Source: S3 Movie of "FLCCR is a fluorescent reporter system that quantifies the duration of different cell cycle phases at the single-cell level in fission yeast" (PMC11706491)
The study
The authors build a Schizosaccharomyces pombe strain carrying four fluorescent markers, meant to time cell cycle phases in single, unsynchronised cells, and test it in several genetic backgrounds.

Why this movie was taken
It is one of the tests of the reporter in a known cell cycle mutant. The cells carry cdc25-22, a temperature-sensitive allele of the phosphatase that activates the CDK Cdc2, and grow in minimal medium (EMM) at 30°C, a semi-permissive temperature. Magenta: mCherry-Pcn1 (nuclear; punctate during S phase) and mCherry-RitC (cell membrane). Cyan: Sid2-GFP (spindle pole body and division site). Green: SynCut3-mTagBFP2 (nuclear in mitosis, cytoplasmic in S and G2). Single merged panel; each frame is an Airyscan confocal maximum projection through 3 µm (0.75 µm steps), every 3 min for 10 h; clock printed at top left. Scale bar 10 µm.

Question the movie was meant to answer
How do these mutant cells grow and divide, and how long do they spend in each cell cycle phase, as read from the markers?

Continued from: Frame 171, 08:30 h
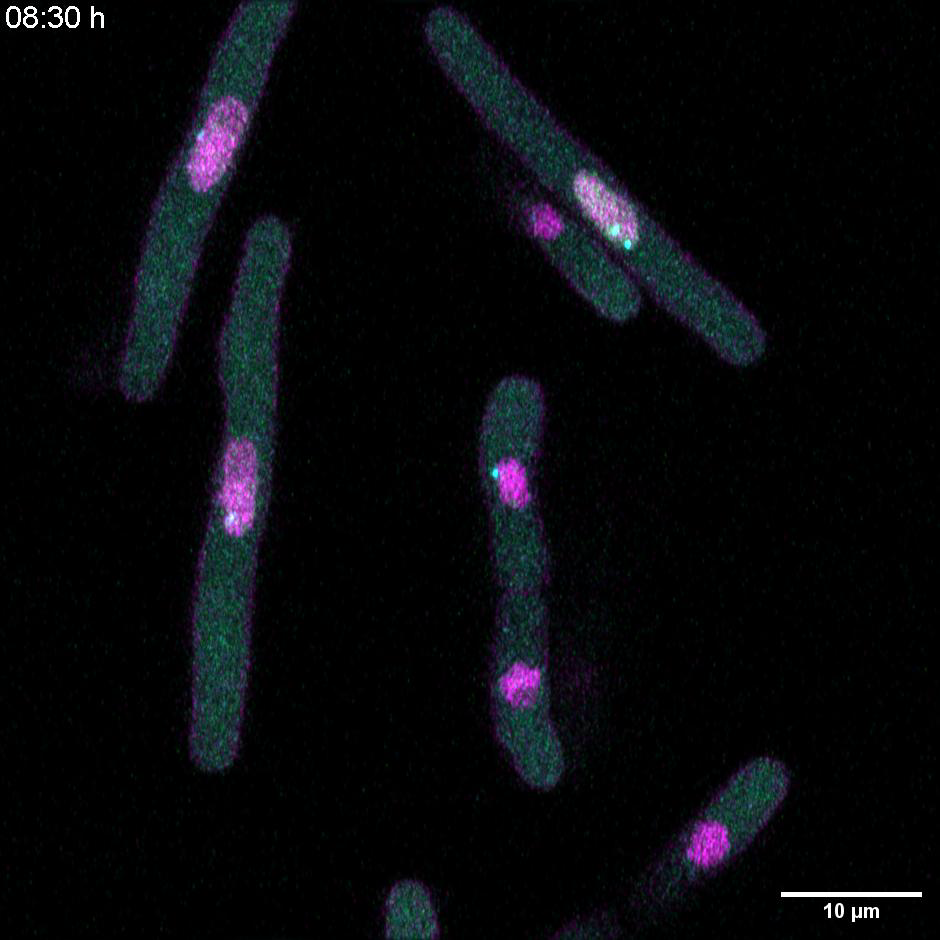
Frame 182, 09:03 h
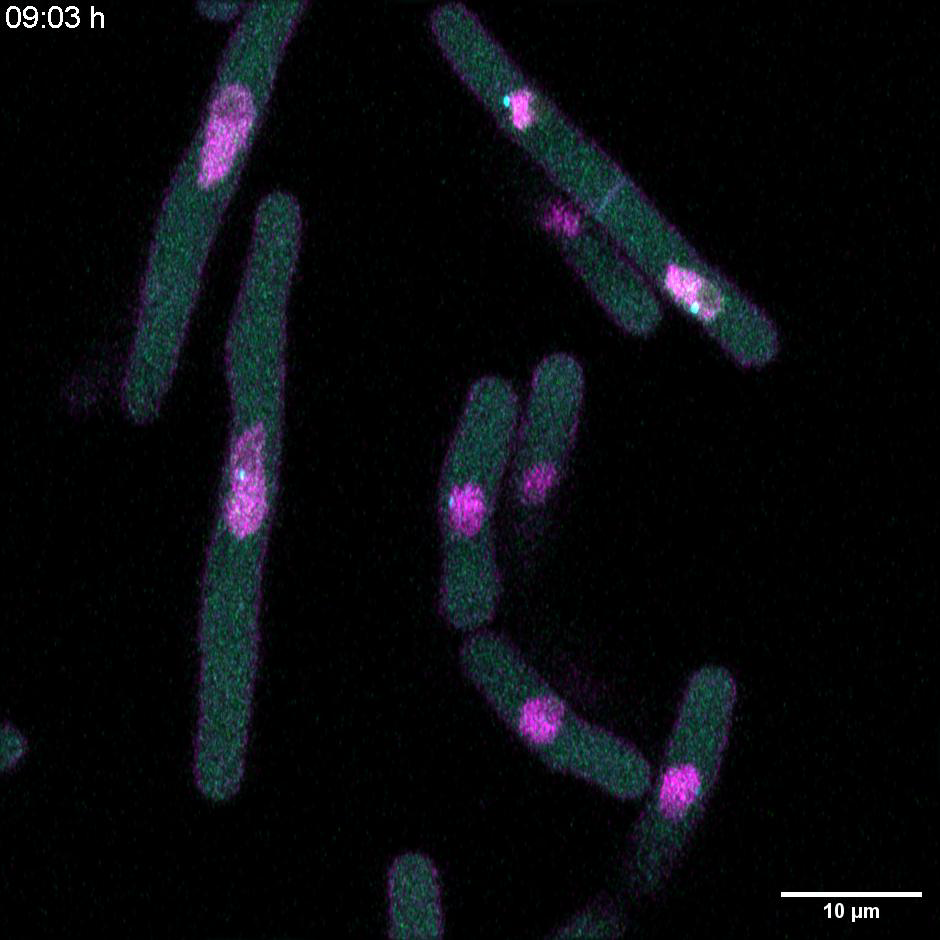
The 34 µm cell has completed mitosis and begun septation, so even this late an entry leads to a division at normal pace. Its Sid2-marked poles part from about 7 µm at 08:42 to 15 µm by 08:48, about 1.3 µm per minute, and Sid2 crosses mid-cell by 08:51 while SynCut3 is still nuclear in the larger nucleus, which keeps it about ten minutes longer than the smaller one. By 09:03 Sid2 is fading there, with RitC membrane probably forming. As suspected, the nuclei are unequal (about 8 and 13 µm² in projection) although the septum is nearly central, the third such case here and again after an off-centre spindle. Each carries a round Pcn1-poor region, probably nucleolus, so uneven Pcn1 alone was weak evidence for S phase in my earlier notes.

The notched pair, probably recognisable by one daughter's kink, now has rounded ends hinged at one edge, and cells of about 18 and 16–17 µm.

The longest cell reaches about 43 µm with one pole and cytoplasmic SynCut3: still G2 5 h 15 min after its mother's entry.

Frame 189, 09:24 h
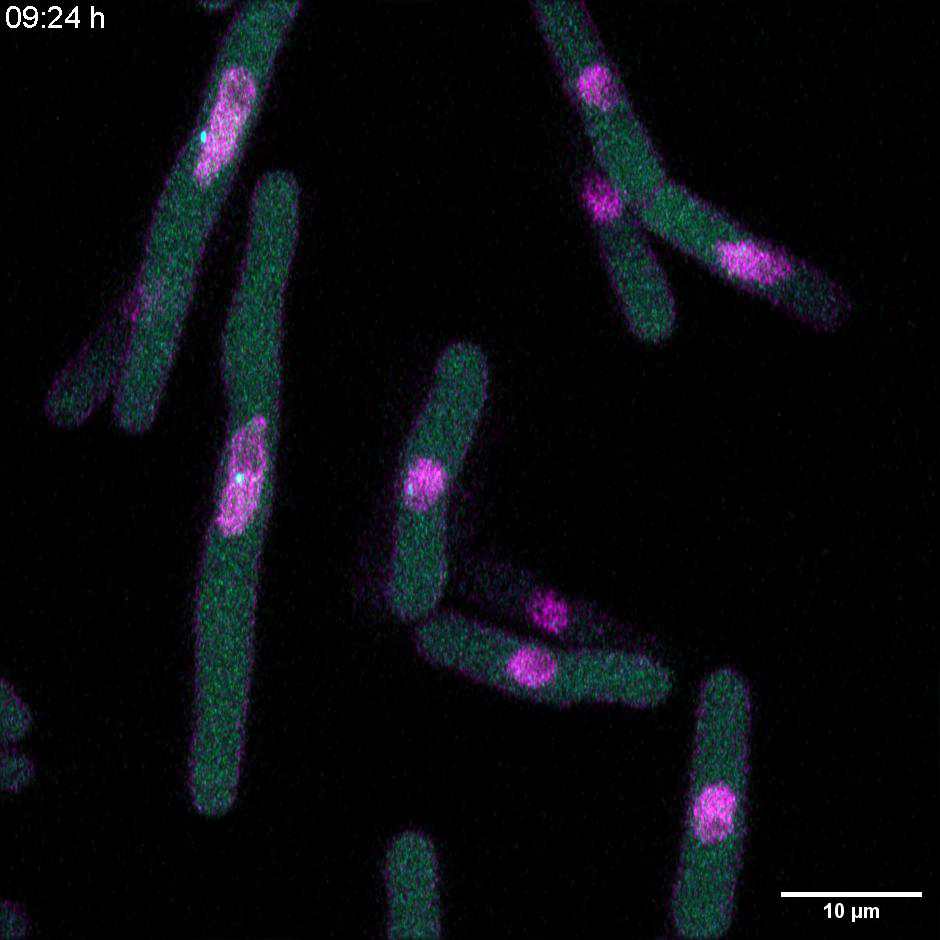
The 34 µm cell has now split, 54–57 minutes after SynCut3 import became clear, within or close to the 48–54 minutes of earlier cells, so late entry costs little or no extra time downstream. Sid2 fades from the division site by about 09:09, leaving RitC membrane. The pair stays straight until 09:21 and is sharply bent by 09:24, probably because turgor snaps the weakened wall open in one jump. SynCut3 has left both nuclei, and each has expanded, yet they remain unequal (about 3 versus 5.5 µm long). Pcn1 is more even, but without clear foci S phase stays unresolved.

The longest cell adds about 2.5 µm, reaching 46 µm with one Sid2-marked pole and cytoplasmic SynCut3. It remains in G2 5 h 36 min after its mother's entry and grows at an undiminished 0.12 µm/min, so it is delayed in mitotic entry but not biosynthetically stalled. Its neighbour, over 32 µm and cut by the field, also shows one pole and an elongated nucleus without mitotic import.

The hinged pair tilts out of depth and returns, each nearly 2 µm longer and apparently in G2.

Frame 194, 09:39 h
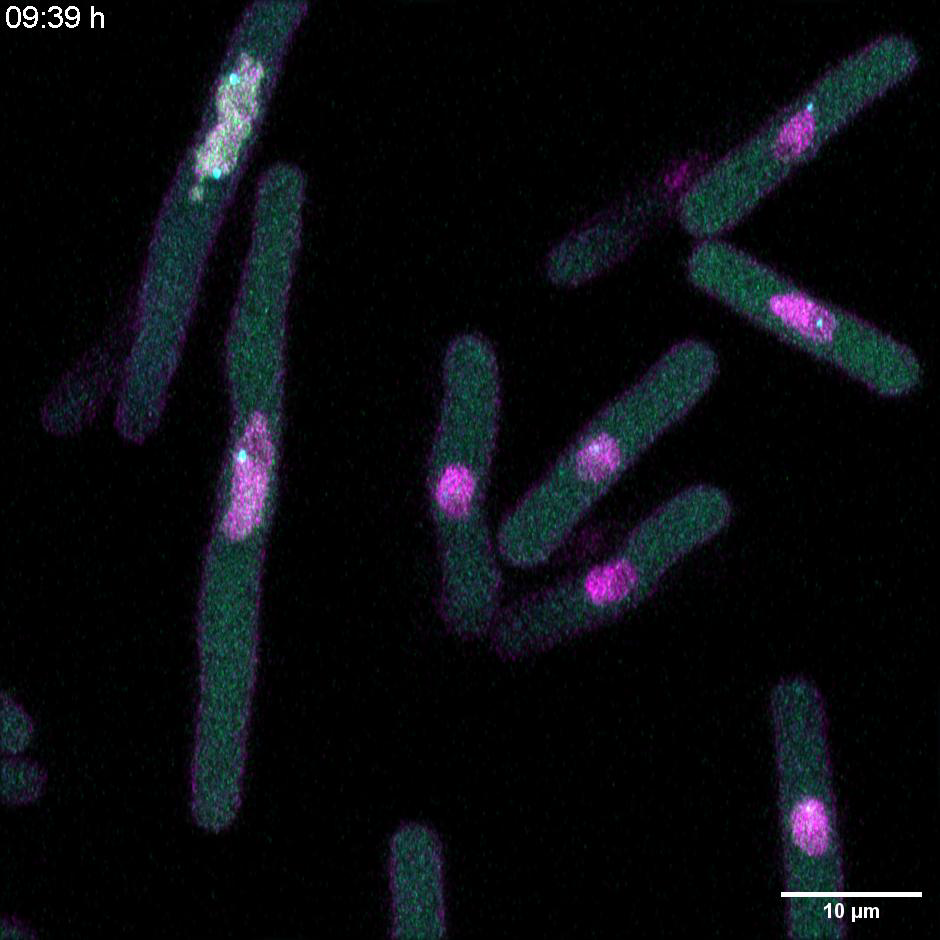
The longest cell's neighbour has now crossed the Cdc2 threshold and entered anaphase, leaving the longest cell as the holdout. SynCut3 is clearly building up in the neighbour's nucleus by 09:30, when two close Sid2-marked poles appear; by 09:39 they are about 7 µm apart and the cytoplasm is depleted of SynCut3. The closed nucleus becomes lobed as the spindle lengthens inside it, and a small SynCut3-rich tail extends beyond one pole, probably an envelope protrusion, though lost nuclear material cannot be excluded.

The longest cell reaches about 48 µm, still growing at 0.12 µm/min, with cytoplasmic SynCut3 and one pole, in G2 5 h 51 min after its mother's entry.

The newly split daughters fold into a V with rounded ends. Now in depth, they measure about 20 and 17.5 µm, and the shorter carries the larger nucleus, so nuclear partition, not septum placement, explains the mismatch. The remaining cells stay in apparent G2.

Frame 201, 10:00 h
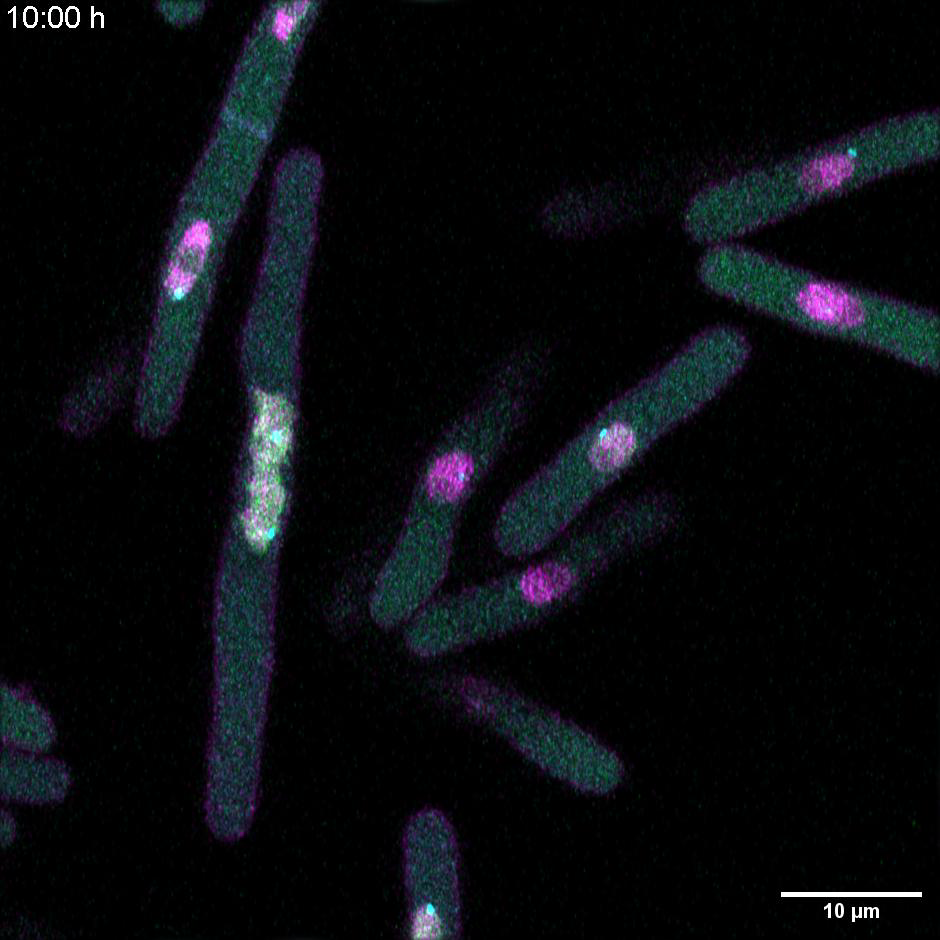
The longest cell has finally crossed the Cdc2 threshold, at about 49 µm and six hours after its mother's entry, so even this extreme G2 was a delay rather than a permanent block. SynCut3 begins building up in its nucleus around 09:48, when two close Sid2-marked poles appear; by 09:57 the cytoplasm is depleted and the poles are about 5.5 µm apart, and by 10:00 the nucleus is lobed, consistent with early anaphase. Whether its nuclei will be equal cannot be told, because the movie ends before segregation.

Its neighbour completes anaphase, its nuclei joined by a thin bridge at 09:45–09:48. The bridge is gone by 09:54, when SynCut3 has largely left and Sid2 crosses the division site; Sid2 then fades. Its two nuclei looked nearly equal before one moved out of the field (about 14 µm² each), so great length alone does not make partition unequal. The earlier tail leaves no visible detached fragment, favouring a transient envelope protrusion.

A cell cut by the field edge shows nuclear SynCut3, probably mitotic. The central cell, about 22 µm, has a slightly paler nucleus, too weak to call entry.

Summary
Fission yeast enter mitosis when Cdc25 removes the inhibitory phosphate that Wee1 places on Cdc2. With Cdc25 weakened, these cells kept growing in G2 and divided late. Two 22 µm cells reached over 30 µm before SynCut3 surged into their nuclei at about 01:36. Their Sid2-marked poles then separated, Sid2 moved to the division site from 02:00, and RitC membrane crossed mid-cell by 02:30.

The four daughters then diverged. The upper pair entered mitosis by 03:48 at about 22 and 25 µm, the lower pair around 04:36 and 05:18 at about 30 and 34 µm. Later entries ranged from 23–24 µm at 07:06 to 49 µm at 09:48, when the last holdout committed six hours after its mother.

Once Cdc2 fired, events kept pace: poles separated at roughly 1–1.4 µm per minute in anaphase, and daughters hinged apart 48–57 minutes after entry. All divisions followed to completion produced daughters with nuclei, but three of them made nuclei of clearly unequal size.

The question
Partly answered. Cells grow at about 0.1 µm per minute, mostly in apparent G2, and divide long but near mid-cell. Entry-to-entry intervals ran from about 2 h 10 min to 6 h; wild-type cells with the same markers that could be followed took about 2 h 50 min to 3 h 25 min and divided at about 15–17 µm. The shortest mutant cycles are thus below wild type, plausibly because those cells are born near wild-type division length. Nearly all the variation lies before mitosis: strong nuclear SynCut3 lasted about 15–33 minutes (15–21 in the wild-type cells timed the same way), and separation followed entry by 48–57 minutes, against about 45 in one wild-type cell. The clearest evidence is at 01:36–02:33, 03:48–04:39, 07:06–08:30 and 09:48–10:00. G1 and S phase cannot be timed: Pcn1 crowds into part of each nucleus at septation, as in wild type, but foci were never resolved and Pcn1-poor nucleoli mimic uneven patterns. Tilting cells, few lineages and entries near the movie's end also prevent reliable averages.

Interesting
1. Entry length varied at least twofold, and longer relatives sometimes entered later. Inherited Cdc25, Wee1 or Cdr2 levels, or replication stress, could set timing beside size. In two sister pairs with unequal nuclei, the sister with the larger nucleus entered first, so inherited nuclear content is another candidate. The variability is clear, its cause unknown, and two pairs prove nothing. Tracking tagged Cdc25 and Wee1 with nuclear volume through many lineages, with and without checkpoint genes such as rad3 or cds1, would test this.

2. Three long cells (about 30–34 µm at entry) made nuclei differing about 1.7-fold in projected area despite near-central septa, each after a spindle that left much of the nucleus beyond one pole. Another cell over 32 µm made nearly equal nuclei, so length alone is not enough. In the first pair the gap narrowed to about 1.3-fold over two hours, in line with the nuclear size correction reported in other fission yeast (PMC6899009). Off-centre spindles could divide the envelope unevenly; mis-segregation is an alternative. The size difference is fairly certain, its cause is not. Imaging tagged histones, centromeres, the nuclear envelope and tubulin in 3D would separate these.

3. The longest cell elongated almost linearly, its rate rising only from about 0.11 to 0.12 µm per minute as it grew from 21 to 48 µm. Extension may therefore be limited at the tips rather than scale with cytoplasm. One lineage makes this suggestive; measuring growth, protein synthesis and tip Cdc42 across sizes would test it.

